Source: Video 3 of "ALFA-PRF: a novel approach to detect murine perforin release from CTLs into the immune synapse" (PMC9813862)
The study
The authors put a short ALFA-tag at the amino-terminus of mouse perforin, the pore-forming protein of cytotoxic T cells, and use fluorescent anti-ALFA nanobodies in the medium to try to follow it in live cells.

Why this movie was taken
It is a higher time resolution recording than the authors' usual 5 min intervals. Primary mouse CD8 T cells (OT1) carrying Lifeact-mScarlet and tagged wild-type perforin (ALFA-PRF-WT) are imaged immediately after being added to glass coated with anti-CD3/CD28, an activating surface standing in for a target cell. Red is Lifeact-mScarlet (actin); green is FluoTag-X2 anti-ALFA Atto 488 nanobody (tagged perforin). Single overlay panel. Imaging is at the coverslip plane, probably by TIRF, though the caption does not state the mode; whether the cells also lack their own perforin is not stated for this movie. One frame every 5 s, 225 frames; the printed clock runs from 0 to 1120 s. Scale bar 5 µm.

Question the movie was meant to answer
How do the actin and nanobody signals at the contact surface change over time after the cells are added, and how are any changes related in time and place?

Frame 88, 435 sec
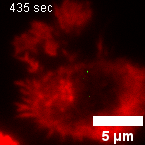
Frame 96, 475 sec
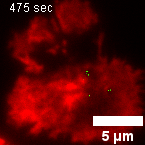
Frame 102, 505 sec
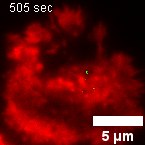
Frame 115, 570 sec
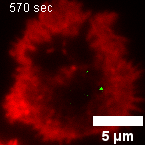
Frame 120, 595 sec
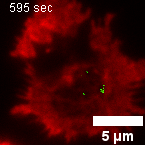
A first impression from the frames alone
Gains in exposed perforin tend to fall in phases when the actin rim is breaking up, so an opened seal or changed tension may control the signal. The notes relate nanobody signal to actin directly above it. The distant rim may matter as much. The first lasting puncta (400-435 s) appear as the left edge recedes to spikes and an upper arm dissolves. The cluster's main growth (575-645 s) spans the prong retraction and the bare-spike left margin. Its later step (785-805 s) comes just after the near-global retraction at about 760 s. The left group becomes regular from 895 s in another spiky phase, and the central pair strengthens at 1095-1115 s beside bare left spikes. Local actin was rising during the largest gain, so local thinning alone explains it poorly. One inferred reading is that a broken rim lets nanobody reach older perforin in the cleft. Another is that retraction changes membrane tension and favours granule fusion. The counterexamples are the right-border punctum at 540 s and the added puncta near 475 s, which arose during re-spreading. Nanobodies are also small and may enter even a tight cleft quickly.

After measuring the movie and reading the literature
Perforin signal steps do not follow rim break-up
In one killer T cell the exposed perforin signal rises in steps, but only 4 of 8 steps came while the outer actin rim was retracting, about what chance gives, so a link between an opening rim and the signal is not shown.

What cannot be tested comes first: this movie has no fusion marker, cleft tracer or tension probe, its green channel is clipped for display, and it is the only cell opened at 5 s intervals. Cause is therefore out of reach; only timing can be judged.

A killer T cell landing on an activating surface spreads, clears actin from its centre and releases perforin. The first reader proposed that new perforin signal tends to appear while the outer actin rim breaks up, because an opened rim admits nanobody or retraction alters tension.

The steps are real. A few stationary sites switch on from 400 s. The largest grows from 540 to 635 s, steps again from 760 to 805 s, and total signal creeps upward to the end.

The link to the rim is not shown. Of 8 gain events in total signal, 4 fell while contact area was shrinking, as it was 55% of the time. First puncta and the small left group do coincide with a broken rim. But the largest gain (575-645 s) occurred with the annulus about 90% covered, and the 785-805 s step during re-spreading. Total and main-cluster gains are unrelated to rim level or opening rate (p>=0.29), and the best delayed correlations, 0.51 and 0.57 at 60 s, are matched often enough by shifted data (p=0.38 and 0.18).

Several measurements lean the other way. Five of 7 main-cluster events fall in shrinking phases at the lenient threshold (2 of 4 at the stricter). Three of 4 retractions were followed by a gain within 60 s, including +10.9 after the 825-900 s collapse, which itself brought a loss. The left group correlates with a poor rim (p=0.008 alone, 0.43 across sites). A planted 75% coupling would be missed 40% of the time. Weak or delayed coupling therefore survives as a possibility.

The access idea fares worst. The protocol keeps nanobody present throughout, and gains at different sites are uncorrelated in all six pairs, whereas a shared opening should brighten them together. Five-minute movies show no relation in 0 of 3 positive cases, though they cannot test timing.

The source paper shows this cell and reports 202 +/- 46 s from actin clearance to first perforin in 11 cells, but does not relate later gains to the rim. The nearest opened paper places degranulation in centrally actin-poor areas.

My reading, at about 75%: stepwise release at fixed sites under a rim that cycles repeatedly, with coincidences expected by chance. That the steps are fusion is inferred. Interest is low.

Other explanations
(1) An opened rim admits nanobody to older perforin: about 5%, no tracer test possible. FOR: first puncta and left group at lower coverage. AGAINST: by the protocol, cells are pre-incubated in nanobody and imaged with it present; sites do not rise together (0 of 6 pairs correlated), which a shared opening would predict; the largest opening after release began (coverage 0.94->0.70, 860-895 s) gave main +0.4/min and total -4.8/min. AGAINST this rejection: total rose 10.9 in the next 60 s.
(2) Retraction changes tension and favours fusion, perhaps with delay: about 12%, no tension or fusion test possible. FOR: 495-635 s half-cycle; 3 of 4 retractions followed by gain; r about 0.5 at 60 s. AGAINST: not significant (p 0.18-0.38); 2 of 5 retractions lost signal while under way; PMC5013665 ties actin assembly, not rim loss, to tension that merges fused vesicles.
(3) Local actin thinning controls gains: about 4%. Main site: r=-0.03, p=0.87; rate r=-0.05; local red rose 56->89 during the main gain.
(4) Height, focus or display-threshold effects as main cause: about 4%; not testable without raw data. They may contribute to the main-cluster dip 30->21 at 635-650 s and flicker of small puncta.

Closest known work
Nearest, PMC4448150 (opened, passages read): TIRF of CTLs on anti-CD3 glass, 14 cells; degranulation occurs where central actin is reduced and actin recovers only after secretion. Same: live actin and release on activating glass. Differs: central actin and Lamp1-EGFP, no repeated outer-rim cycles. What would be left as new is only timing of later gains against outer-rim cycles, and that is not shown here. PMC9184626 (passages read): degranulation gated by mechanically active integrins at close contacts; opposite in spirit to an opened seal. PMC5013665 (passages read): actin-generated tension merges vesicles in chromaffin cells. PMC8966475 (passages read): CTL spreading and granules on anti-CD3 glass; no rim-versus-gain timing in passages read. PMC6764986 (passages read): ALFA nanobody, low picomolar affinity; association rate not found. PMC3172191, PMC5835143 (abstract openings only): NK degranulation in hypodense areas of a pervasive actin network.

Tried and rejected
Three red thresholds and three rim measures; level, rate and lags to 120 s; four site groups; gain share in retracting or low-rim frames; half-cycle table; event counts at two thresholds; pairwise site co-rise; family-wise correction; local actin; planted positive control (crashed in a check, fixed); per-cell steps in 5 other movies. No identical adjacent frames in the compared rows. Slow movies cannot test lag. The absence of co-rise between sites has no planted control of its own.

